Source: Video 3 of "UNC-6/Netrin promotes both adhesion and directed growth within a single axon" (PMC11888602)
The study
The authors film single axons growing in living, levamisole-anaesthetised L2 larvae and compare wild-type animals with guidance mutants. The main cell is PDE, a neuron born after hatching whose axon in the wild-type adult joins the ventral nerve cord.

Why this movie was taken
It shows an slt-1(eh15) mutant, which lacks SLT-1/Slit, a guidance cue made in dorsal regions of the worm and previously described as a repellent. Single greyscale panel. The marker is not named in the caption; from the text it should be mCherry-PH driven by the lin-32 promoter, which labels the PDE membrane; the neighbouring PVD neuron and PDE sheath and socket glia can also be visible. Spinning-disk confocal, one image every 3 min; printed clock 0 to 189 min. Scale bar 5 µm. Body axes and nerve cords are not labelled in the frames shown. A red circle is drawn in the last frame; its meaning is not stated.

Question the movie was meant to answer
How does the PDE axon form and grow over time in an animal without SLT-1?

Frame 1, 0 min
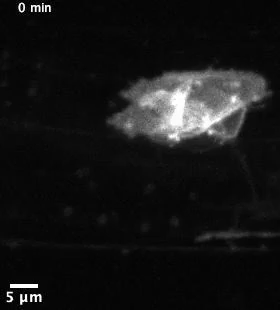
The cells filmed here probably belong to the postdeirid group, whose final members include the PDE neuron, its lineage neighbour PVD and PDE's sheath and socket glia, all descended from the V5 seam cell. That lineage divides during L2 (PMC5765345), so some of these cells may still be precursors. PDE is a dopaminergic mechanosensory neuron with a ciliated dendrite and an axon that normally runs ventrally to the nerve cord. In work on other worm axons, ventral UNC-6/netrin attracts through UNC-40/DCC, while dorsal SLT-1 repels through SAX-3/Robo. In fixed-stage work the PDE axon is only weakly misguided in slt-1(eh15), much less than without SAX-3 (PMC3680500). This movie can therefore test whether losing SLT-1 disturbs the start of the axon, its advance, or neither, while netrin remains.

No long axon is obvious yet. The membrane marker outlines a tight cluster of overlapping cells with short, ragged protrusions, including a small bright one on the side facing the long, cord-like fibres, presumably ventral. The very bright bar inside the cluster is probably stacked membranes of two touching cells. A faint process already runs from near the small, angular outlined profile toward those fibres; being established this early, it more likely belongs to an earlier-born neuron than to PDE or PVD. The brighter fibre with a blunt end near the presumed cord is also unidentified.

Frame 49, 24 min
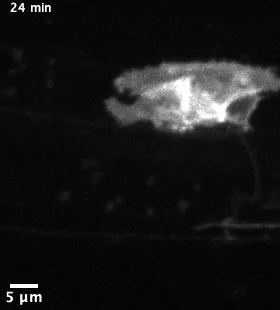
PDE still has no stable axon; the group is remodelling its surface and testing its surroundings with short-lived protrusions. The small ventral-side bulge seen at the start has not lengthened: that edge carries changing stubs a micrometre or two long. A thin spike leaves the ventral corner of the angular profile at about 12 min and is gone by 15 min; another stands off the profile's outer side at 21 min and is gone by 24. Such turnover probably reflects actin-driven filopodia that extend and collapse without being stabilised, though I cannot assign each to PDE rather than to glia, PVD or their precursors.

The clearest lasting change is where the cluster meets that profile: a straight border bends into a vertex by 3 min, and membrane signal there stays strong through 24 min. Cells may be shifting contacts or piling up membrane; calling it an axon initiation site would be premature. The angular profile could be a cell or a gap framed by thin processes.

The faint ventral process keeps its course and angular bend, supporting an established neurite of some earlier-born neuron rather than a new PDE axon.

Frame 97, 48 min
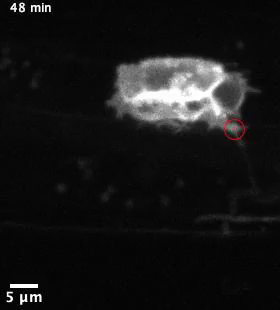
The dorsal cell is rounding up, probably to divide, and the cluster has now put out its most axon-like protrusion so far, on the presumed ventral side. The dorsal cell is a flat strip about 30 µm long until 36 min, then draws in its ends to about 20 µm by 45 to 48 min, and the single dark, nucleus-like area in it gives way to a mottled interior. Rounding this fast suggests entry into mitosis, though contraction alone is possible without a nuclear marker. The bright internal bar tilts from 27 min, runs into the vertex by 33 to 36 min, and forms a seam along the cluster's long axis by 48 min. Such mobility favours apposed membranes over a fixed dendrite.

The angular profile rounds up and bears fine spikes, so it now looks more like a cell than a gap. A bright spur runs ventrally along its border, and at 48 min a broader stub about 3 µm long, marked by the authors' circle, lies where the faint neurite begins. This may be PDE's nascent axon, perhaps using the older neurite as a track, but PVD or glial membrane remains possible. If it is PDE's and persists, ventral initiation can occur without SLT-1, plausibly through netrin.

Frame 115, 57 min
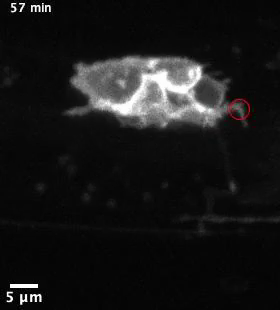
The dorsal cell now appears to divide, while the presumed axon fails to consolidate along its first ventral route. The bright seam buckles into the rounded dorsal cell by 51 min, forming a peak, and by 57 a bright patch on the opposite, dorsal edge faces it, leaving a large and a small compartment each with its own dark interior. Rounding followed within about ten minutes by a cleft favours an unequal cytokinesis, although a ventral neighbour wedging upward is still possible without a nuclear marker. If so, this lineage is still producing cells as the first axon-like protrusions appear.

The broad stub seen at 48 min persists at 51, merges with the corner beneath the rounded cell by 54, and is gone by 57. The authors' circle then marks a thin process a few micrometres long that leaves that corner along the body axis and bends ventrally. Another spike appears at the opposite end, so probing is not confined to the ventral side. This could be weak polarity without SLT-1 or ordinary exploration; one mutant cannot distinguish them.

The faint older neurite stays in place, apart from the new process, which weakens my idea that the axon was using it as a track.

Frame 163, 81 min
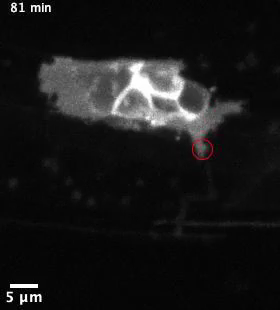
The presumed PDE growth zone now spreads into a broad, branched front instead of extending one thin axon. The thin process seen at 57 min gives way to a spiky sheet by 63; a ventral lobe already projects from it at 63 to 66, and by 81 the sheet forks into one arm along the body axis and one ventral arm about 4 µm long. The circle, probably the authors' tip mark, moves from the sheet to the ventral arm only at 81, so it need not follow one continuous process. This resembles a growth cone testing two directions, with netrin a plausible ventral bias without SLT-1, though a glial sheet remains possible. The ventral arm aims at the older faint neurite, so I would reopen the track idea.

Bright membrane bridges the dorsal cell from its ventral to its dorsal border by 60 to 63, and the large and small compartments stay separate afterward, as expected if the division has finished; wedging would explain it less simply. The long spike at the opposite end is gone by 60, and the larger compartment there flattens and spreads, like a daughter cell respreading after mitosis.

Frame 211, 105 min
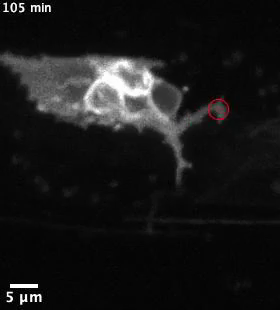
The presumed PDE growth front resolves from a broad sheet into two slender processes. The ventral arm first retracts, losing roughly 3 µm between 84 and 87 min, then regrows from 93 min and reaches about 10 µm from the fork by 105. It covers the upper part of the older faint neurite, with its tip near that neurite's bend, which strengthens the track idea. Along the body axis, the sheet remains a fan until about 96 min, then narrows by 105 into a thin arm with a small swollen tip, as if the growth cone advanced while the membrane behind it collapsed into a shaft.

The circle moves to the axial arm at 84 min and stays there, so I should not assume the ventral arm is PDE's: it could be a second PDE branch or belong to PVD. If the circled tip is PDE's, the axon is extending without SLT-1 but not yet straight toward the cord; one animal cannot show whether that is a defect.

The cell beneath the seam rounds up, while the cell at the opposite end draws out a tapered dorsal edge.

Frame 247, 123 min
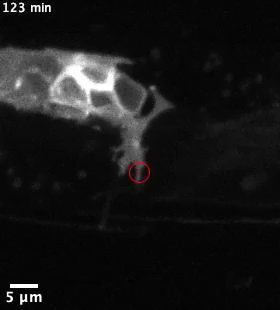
The presumed PDE growth zone switches direction, from the axial arm to the ventral one, with the two changing largely in opposition. The axial tip flares into a spiky fan by 108 to 111 min while the ventral arm shrinks to a short spike. The fan then thins, leaving an angular spur around a gap beside the rounded cell. Ventrally, a wedge forms at 117 min and gains roughly 5 µm by 120, then broadens into a ragged, filopodia-bearing front by 123. Such alternation suggests one cell redistributing actin and membrane between competing fronts, with netrin perhaps favouring the ventral one, though separate cells could coincide.

The circle follows this switch, so my caution that the ventral arm might not be PDE's now looks less warranted. The faint neurite remains when that arm withdraws, confirming it as a separate, older process that could guide regrowth. Ventral outgrowth is therefore possible without SLT-1, but this front has already retracted and regrown, so it may not yet be stable.

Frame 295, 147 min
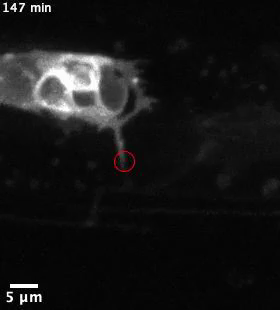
The presumed PDE axon passes from exploring to consolidating, then loses ground. At 126 to 129 min its ventral front is a flared growth cone with side filopodia, one several micrometres long. By 135 the flare has collapsed into a smooth shaft about 10 µm long, probably as actin protrusions withdrew and microtubules filled the core. The tip then backs up by about 4 µm, mostly between 138 and 144, and has barely recovered by 147. Without SLT-1 this cell can still form a ventral axon, plausibly using netrin, but cannot yet keep its tip advancing; wild-type axons may also pause and retract.

The shaft lies over the upper stretch of the older neurite, and at 132 to 135 its tip sits at that neurite's bend; when the tip withdraws, the bend and the faint stretch above it reappear in the same place. This supports close tracking, or a shared substrate, as far as the bend. The axial spur regains a spike as the ventral front narrows, but loses it by 141 while the axon is also shortening, so my idea of strict competition weakens.

Membrane from the dorsal edge spreads around the rounded cell by 135 and becomes a ragged sheet, perhaps glia beginning to wrap it. From about 138 min another, dimmer sheet creeps ventrally from beneath the cluster, beside the axon, with a frayed edge and no shaft; its owner is unknown.

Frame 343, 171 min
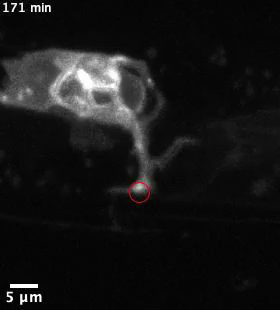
The presumed PDE axon resumes ventral growth, so its earlier retreat was reversible without SLT-1. The tip stalls through 153 min, then gains about 3 µm by 159 and advances more slowly afterward; the shaft is about 12 µm long at 171, with a swollen, bright tip still some 5 µm short of the nearest cord-like fibre. The shaft also thickens, probably from membrane delivery and microtubule entry. The tip has returned to the older neurite's bend and slows there, at the place it reached before retreating, which suggests a local substrate or stopping point.

The growth cone is also exploring sideways. Short filopodia at 162 min become a flattened flare by 165; by 171 one angled branch extends roughly 9 µm, having formed within 6 min, which favours a fast filopodium or trial branch over a settled axon arm. From 168 a second thin process runs from the tip the other way along the body axis, over the older neurite's axial stretch, so contact with that neurite may be guiding the growth cone.

The axial spur smooths into a loop as ventral growth resumes, compatible with partial competition. Netrin could sustain the ventral bias, while the sideways probing may or may not reflect missing SLT-1. The dim sheet ventral to the cluster keeps spreading beside the axon.

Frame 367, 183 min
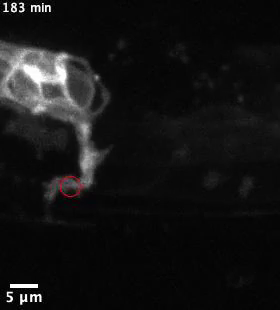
The presumed PDE axon spreads along the body axis at a level short of the cord, onto the thin process lying along the older neurite, while its opposite side branch withdraws. A swelling appears on that process by 174 min, and by 177 it is continuous with the neurite's ventral stretch; at 177 to 180 a thin finger also runs about 4 µm past the neurite's ventral turn, then withdraws. By 183 the arm is a ragged band about 6 to 7 µm long that turns ventrally for roughly 3 µm, with only faint neurite between it and the cord-like fibre. The side branch stays long until 177, then roughly halves by 183, favouring a trial branch.

This turn need not be a guidance error. In the study's wild-type movie the PDE axon also stops about 8 µm from the cord, spreads along the body axis into a T for more than half an hour, and only then sends a second outgrowth ventrally; here the axon has turned about 6 µm from the deeper fibre. An intermediate substrate at this level, which the older neurite's bend may also follow, could capture it, with netrin or adhesion probably involved. The circle lies only about 3 µm along the arm, so the far part could be swollen older neurite or a filopodium. Arrival at the cord is not shown.

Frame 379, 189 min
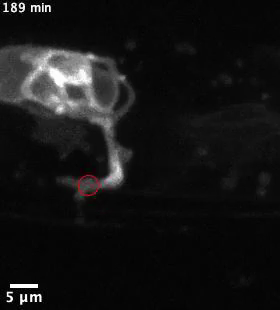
The presumed PDE axon consolidates its turn along the body axis, still short of the cord. A bright swelling appears near the ventral end of the shaft at 186 min, and by 189 the elbow is thick and bright, as if membrane and cytoskeleton were moving forward into the new direction. The circled tip advances about 2 µm along the body axis, mostly after 186, while the opposite side branch shrinks to a blunt stub, supporting its reading as a trial branch.

At the front, the thin axial finger that had withdrawn at 183 is out again and extends roughly 4 µm beyond the older neurite's ventral turn, while the bright ventral portion shrinks. The growth cone thus probes past the neurite as well as along it, so the neurite cannot be its only guide; a substrate running along the body axis at this level would fit both. Only a faint process reaches the cord-like fibre.

Without SLT-1, this cell initiated and elongated ventrally, plausibly through netrin, and reached an axial turn like the stop made by the study's wild-type axon. What differs in this animal is the slow, repeated start: earlier axial arms, forking and reversals. The final ventral step toward the cord is not shown, and one animal cannot tell which features reflect losing SLT-1.

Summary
PDE must turn a motile surface into one stable axon aimed at the ventral cord. In other worm axons, ventral netrin attracts and dorsal Slit repels; this animal lacks Slit. From 0 to 24 min the cluster makes only short-lived protrusions. The dorsal cell then rounds up (about 30 to 20 µm long, 36 to 48 min) and appears to divide unequally by 60 to 63, so the lineage was probably still producing cells. A ventral stub appears at 48 min but is gone by 57. The presumed PDE growth zone spreads into a spiky sheet (63 to 81 min) and resolves by 105 into ventral and axial arms. The axial arm flares and thins while the ventral arm shrinks, and by 123 a broad ventral front replaces it. A smooth shaft forms by 135, backs up about 4 µm (138 to 144), then regrows to about 12 µm by 171. From 174 min the tip turns along the body axis, and by 189 the elbow is thick and bright. Actin-driven probing followed by microtubule entry would probably explain this sequence, but neither was labelled.

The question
The movie answers partly. Without SLT-1, the presumed PDE axon forms by repeated trial: multidirectional protrusions (57 min), two arms (105), a ventral shaft (135 to 171) and an axial turn (174 to 189). SLT-1 is therefore not essential for ventral initiation or for about 12 µm of ventral growth in this animal, plausibly because netrin remains; this agrees with the weak PDE guidance defect reported for slt-1(eh15) (PMC3680500). The study's wild-type axon emerged ventrally, reached a level about 8 µm from the cord within about 15 min, spread there along the body axis, and sent out a second ventral growth more than half an hour later. The mutant's axial turn, about 6 µm from the deeper fibre, resembles that intermediate stop, so it need not be a detour. Its forking, axial arms and reversals near 84 to 87, 105 to 111 and 138 to 144 min do differ from that one wild-type axon. The first 48 min cannot be blamed on losing SLT-1, because cells were probably still dividing. Arrival at the cord is not shown, and several animals are needed.

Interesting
1. The older neurite already had a dog-leg at 0 min. The axon overlies its upper stretch, reaches its bend at 132 to 135, retreats, returns there by 162 to 171 and then turns along its axial stretch. The neurite may be an adhesive guide, or both may meet the same intermediate substrate; the finger that passes the neurite's ventral turn favours the second. Confidence: moderate. Test: label the older neurite's owner separately, ablate it before outgrowth and film PDE.

2. Ventral and axial arms often change in opposition (105 to 123 min), suggesting competition for actin or membrane; the axial spur's spike, lost while the ventral axon was also shortening, argues against strict competition. Confidence: low to moderate. Test: use a PDE-only membrane and F-actin label, then sever one arm by laser and measure the other.

3. The axial sheet beside the rounded cell becomes a smooth loop that persists from 171 to 189 min, while a dim sheet with a frayed edge spreads ventrally from the cluster from about 138 min. Either could be glial, or the loop a retained PDE fold. Confidence: low. Test: image separate glial and PDE markers together, with a nuclear marker to confirm the division.

